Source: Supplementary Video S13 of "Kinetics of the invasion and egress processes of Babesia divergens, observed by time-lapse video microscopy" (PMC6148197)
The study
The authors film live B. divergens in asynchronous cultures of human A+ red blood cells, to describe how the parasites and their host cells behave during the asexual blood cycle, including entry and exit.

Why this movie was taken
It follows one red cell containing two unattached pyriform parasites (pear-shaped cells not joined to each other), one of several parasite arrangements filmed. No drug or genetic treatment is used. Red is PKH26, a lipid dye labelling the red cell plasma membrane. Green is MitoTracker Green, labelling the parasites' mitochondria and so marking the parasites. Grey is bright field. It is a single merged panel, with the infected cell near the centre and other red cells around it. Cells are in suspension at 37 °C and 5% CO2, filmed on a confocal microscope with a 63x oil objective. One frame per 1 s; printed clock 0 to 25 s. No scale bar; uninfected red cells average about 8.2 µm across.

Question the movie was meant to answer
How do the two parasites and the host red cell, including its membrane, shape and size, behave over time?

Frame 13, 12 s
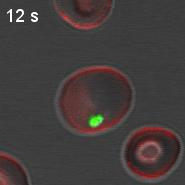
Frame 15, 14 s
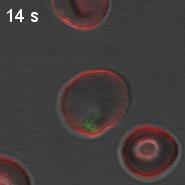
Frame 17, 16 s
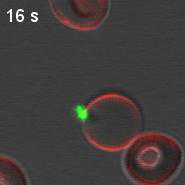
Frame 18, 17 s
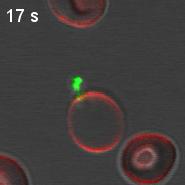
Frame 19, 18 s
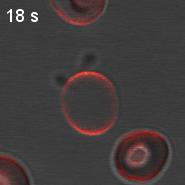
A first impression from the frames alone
At exit the large host jumps away while the small parasite mass hardly moves, which simple mutual recoil does not explain. Seen: from 15 to 16 s the host centre shifts by roughly 3.5-4 µm (scaled on the neighbour) and pushes that neighbour, while the labelled mass shifts only about 1-1.5 µm. The other red cells barely move. Thus the parasite becomes external largely because the host moves off it. Established: at this scale drag dominates, so if two free bodies push each other apart the one with larger drag should move less. Inference: the parasite may have been anchored to something outside the host, such as the coverslip, and pushed or pulled the host off like a cap. Alternatives are a burst of outflow, a sudden host roll, local flow, or out-of-plane parasite motion. Notes 6 and 8 considered recoil without this drag argument.

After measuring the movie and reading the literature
Emptied red cell jumps as parasites leave
In one filmed red cell, the emptied cell jumped 3 to 4 micrometres as two parasites left it and then came back over the next two seconds, which fits motile parasites pushing and dragging it better than a single recoil, although the cause was not tested.

Babesia merozoites leave a red cell by permeabilizing it and pushing through a membrane that stays largely whole. In this movie the emptied host lurches as the first parasite appears outside, and the first reader asked why the large body moved more than the small one. The cause cannot be tested here: no motility inhibitor, beads, depth tracks or glass-contact images exist for this event.

The lurch is real, in one event and one interval. Between 15 and 16 s the host centre shifts 25 px, about 3.3-4.0 um, and the labelled mass 10 px, about 1.3-1.6 um. Distant cells shift about a pixel, and the neighbour is pushed 9 px.

The single interval misleads, however. Over the next two seconds the host moves 16 and 21 px towards the external parasite, ending about 1 um from its start, while the mass first moves 29 px, more than the host. One push would not bring the host back. Nor does an outflow jet fit, since the cell had cleared and shrunk by 15 s with its centre nearly still. The late motion is less clean: neighbour and top cell also shift a few pixels, so flow may contribute.

The host's steps are close to the speed of the released bodies. Large ghost jumps appear in two of four other tracked movies, S6 and S8, after exit; in S8 the ghost moves towards a parasite deforming a neighbour. Against this, S3 and S11 have parasites outside but no comparable jump at exit, and at exit in S8 the parasite moves while the host hardly does. None of the four repeats the claimed form. Motile merozoites pushing and dragging the ghost is the best reading, at about 65 %, and is inferred.

The drag argument is fair for two free bodies. But fading green shows motion out of the plane, and the mass may be one parasite at 15 s and two at 16 s, so its small displacement is uncertain. The well has uncoated glass, and B. bovis merozoites glide on glass, so an anchor is possible but unseen.

The source paper says merozoites drag, flip and displace red cells, but does not mention this jump. Later work shows B. divergens needs actin to escape but not to permeabilize. What remains new is a measured jump and return in one cell: a small case of known motility. The push from glass stays open at about 10 %; fast three-dimensional imaging with glass-contact imaging would decide.

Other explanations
Rivals overlap, so the figures do not sum to 100.
1. Parasite anchored to glass and pushing the host off: a special case of the above. For: uncoated glass-bottom well; B. bovis merozoites glide on glass; small green displacement at 15-16 s. Against: contact never seen; the mass moves 28.7 px in the next second; 0 of 4 tracked movies repeat it. About 12 %.
2. z motion, or a second parasite lit at 16 s, so the 10 px is a projection or identity error. For: green brightness changes and two bodies. It could remove the drag paradox but not the host jump. About 40 % as a contributor.
3. Host rotation with attached parasites: swings of 83 and 46 degrees. The ring has no landmark, so untested; compatible with the best reading.
4. Passive mutual recoil: the host returns over two seconds, which a single push does not give. Under 5 % alone.
5. Outflow jet at lysis: collapse and clearing precede the jump, with about 3 px of motion. Under 10 %; later outflow was not measured.
6. Local flow or drift: about 1 px in distant cells at 15-16 s, so under 5 % for the jump. For the return, the neighbour moves (-7,-3) px and the top cell a few px, so a partial share is possible, about 15 %.

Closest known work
Nearest: PMC6148197 (opened; source). Same species and movies; merozoites drag, flip and displace red cells. Differs: described for free merozoites meeting cells, not the host being left.
PMC12872469 (passages opened): cytochalasin D-treated B. divergens permeabilize but do not escape or locally deform the cell. Differs: no host displacement in the passages read.
PMC10002801 (passages opened; preprint of that work): parasites become motile and escape on average 1 s after permeabilization. Same order of events.
PMC3323635 (passages opened): B. bovis merozoites glide on glass (1.2 um/s), leave trails and pull red cell membrane as they depart; actin drugs block motility. Differs: species, and no host slipping off a parasite in the passages read.
PMC6030552 (abstract only): in malaria parasites the motor drives invasion, not egress.
Left as new: a measured host jump and return at exit, in one event.

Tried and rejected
Colour-threshold segmentation of the host failed when it touched the neighbour or the ring broke (a check was a script error), so ellipse fits were used. Drift, repeated frames, outflow timing and recoil were checked and rejected as main causes of the jump. Blue and green channels were separated to find the second parasite; compression blocks blur its place at 16 s. Circle tracking in S3 is unreliable during invagination, and S6 is uncertain once the ghost defocuses (frame 17 step 11.0 px in a check, 6.0 px). S7 was not tracked. Five searches found no report of host displacement at exit; this is a limited search.

